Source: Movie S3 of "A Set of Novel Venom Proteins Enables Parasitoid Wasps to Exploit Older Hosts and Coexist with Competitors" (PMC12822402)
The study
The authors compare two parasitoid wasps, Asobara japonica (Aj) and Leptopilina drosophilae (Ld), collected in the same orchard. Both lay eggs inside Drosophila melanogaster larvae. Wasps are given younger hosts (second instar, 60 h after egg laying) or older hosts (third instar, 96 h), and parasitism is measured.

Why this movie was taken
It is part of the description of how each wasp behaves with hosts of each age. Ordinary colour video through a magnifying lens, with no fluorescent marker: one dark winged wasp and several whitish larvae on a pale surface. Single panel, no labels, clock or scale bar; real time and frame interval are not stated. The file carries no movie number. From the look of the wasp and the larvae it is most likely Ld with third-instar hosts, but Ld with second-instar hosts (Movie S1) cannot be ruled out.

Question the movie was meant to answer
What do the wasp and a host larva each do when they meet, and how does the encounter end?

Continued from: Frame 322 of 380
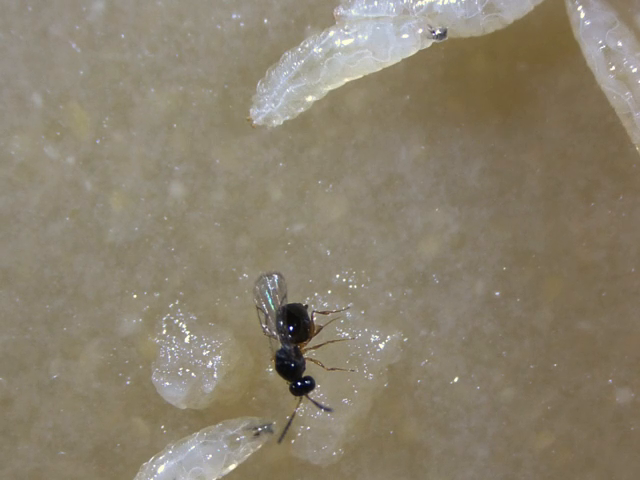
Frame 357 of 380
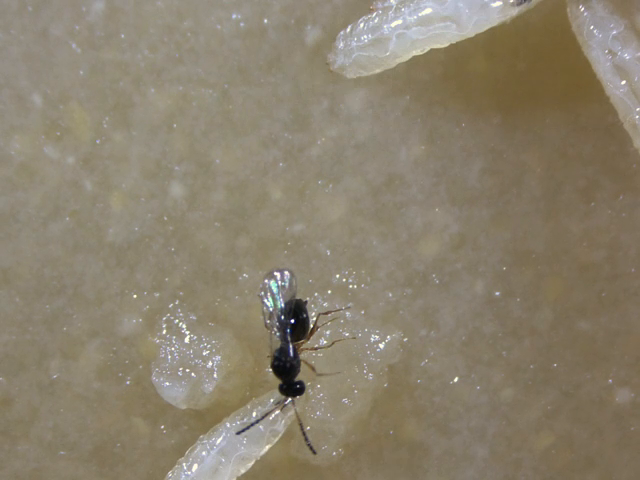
A second larva now brings itself into the wasp's reach, while the first keeps escaping. The newcomer creeps along the food edge until its front end lies at or just beneath her head. Its mouth hooks can no longer be seen, so they may be drawn in, digging into food or hidden by her head. As in the first encounter, ordinary foraging explains this approach.

The wasp stays and spreads her antennae, and one finally lies across the larva's front segments, so she is probably sampling host odour and touch. That strengthens my reading that she senses this larva rather than only food. In the last step her wings shift over her back and her abdomen looks narrower, so she is probably rolling upright, either to handle it or to adjust to being nudged. Her abdomen stays away from it and no ovipositor shows.

The first larva inches forward, then draws its tail up farther, so its crawling remains intact. She does not follow, and whether it carries an egg remains unknown.

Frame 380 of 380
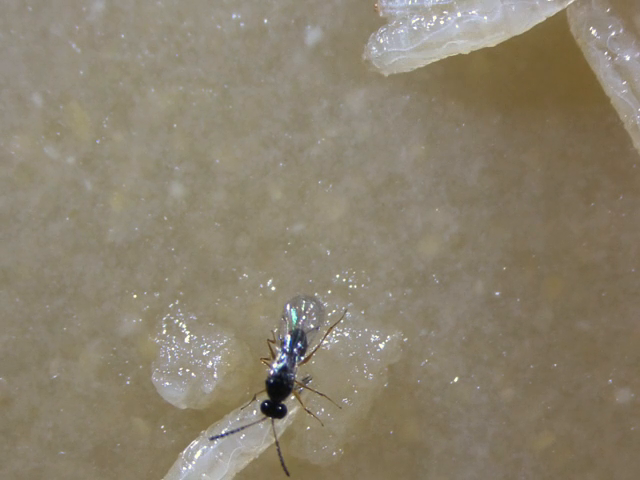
The wasp rights herself and steps onto the second larva's front end, so close contact replaces antennal sampling. She advances about a quarter of her body length while rolling upright: her wings swing over her back, legs appear on both sides, and a foreleg reaches the larva's flank. This supports the roll I suspected last time. One antenna stays along the larva, probably sampling touch and odour. She then holds still, which could be host assessment or just a new footing.

The larva's dark mouth hooks reappear beside her thorax, at the food, so its head passes beneath her and was probably hidden by her body or the food. It neither recoils nor bends, and her abdomen stays straight behind her with no ovipositor visible: no second sting is seen, though one this thin would be easy to miss under her body.

The first larva draws its tail forward and leaves, still crawling normally. The first encounter thus ends in struggle, separation and escape without pursuit; whether she laid an egg remains unknown.

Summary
A parasitoid must hold a host long enough to pierce it, while the larva's touch and pain neurons drive body-wall muscles to resist. Here the larva crawled up to a standing wasp (frames 1–79), probably while foraging, and stalled with her legs on its front end. She pivoted and rolled sideways, a stance that could have aimed or accommodated a sting (130–204), although she took it up again later with no host beside her (255–357). The larva then recoiled by about a fifth of its length, bent and swung its head back and forth (204–231). At 231 her abdomen moved with its head, suggesting a mechanical link. By 235 they were apart. The larva curled into a U (239), wriggled and straightened (247–271), turned away (283) and crawled off (322–380), so its muscles and locomotor circuits were not lastingly paralysed. The wasp did not follow. She stayed at the food, where a second larva reached her (322–357), and she stepped onto it (380), with no sting visible. Real time is unknown. A new picture comes only about every four frames, so fast events can fall between pictures.

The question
The movie answers this partly. The larva meets the wasp by crawling to her (47–79). She keeps leg contact and changes stance but makes no clearly visible sting (130–204). The larva recoils and thrashes (204–231), they separate (235), and it leaves without pursuit (271–380). Behaviourally, the encounter ends in host resistance and escape. In the companion clip described as this wasp laying in a second-instar larva, the host instead ends bent and motionless while she walks off. Whether she was thrown off or withdrew falls between two pictures, and an ovipositor is too fine to see even in that egg-laying clip, so insertion and egg laying cannot be judged, and this is not proof of failed parasitism. The larvae are about 2.4 wasp lengths, against about one and a half in the second-instar clip, so this is very probably the Ld third-instar clip. The supplement describes that clip as defensive rolling that impeded egg laying; the pictures support vigorous resistance and separation, but not a complete roll. One encounter cannot establish an age effect.

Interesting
1. The abdomen tip and larval head moved together at 231 without an obvious leg hold. A barb-like ovipositor clip in *Leptopilina boulardi* is thought to stop a struggling host pulling free (PMC3808285), so she may have been attached; a mouth-hook bite or a shove could look the same. Confidence is low. High-speed side-view video, then dissecting the host for eggs, would test this.

2. The larva resisted by recoil, bending and head swings. Both tracheal trunks stayed on its upper face in nearly every picture of the struggle, with only a modest tilt, so no roll was seen, though one could have fallen between pictures. This fits *L. boulardi* attacks, where front-end stings mainly evoke backing or writhing and mid-body stings evoke rolling; writhing larvae had been pierced about half the time (PMC3808285). I am confident about the bending, less so about its cause. Touching or pricking head and midbody, with touch or class IV neurons silenced, would separate these.

3. The wasp stayed by the food while two larvae came to her. Food might let her wait for hosts rather than chase them, although she may simply have been recovering or feeding. Confidence is low to moderate. Tracking many wasps with food and hosts varied independently would test it.

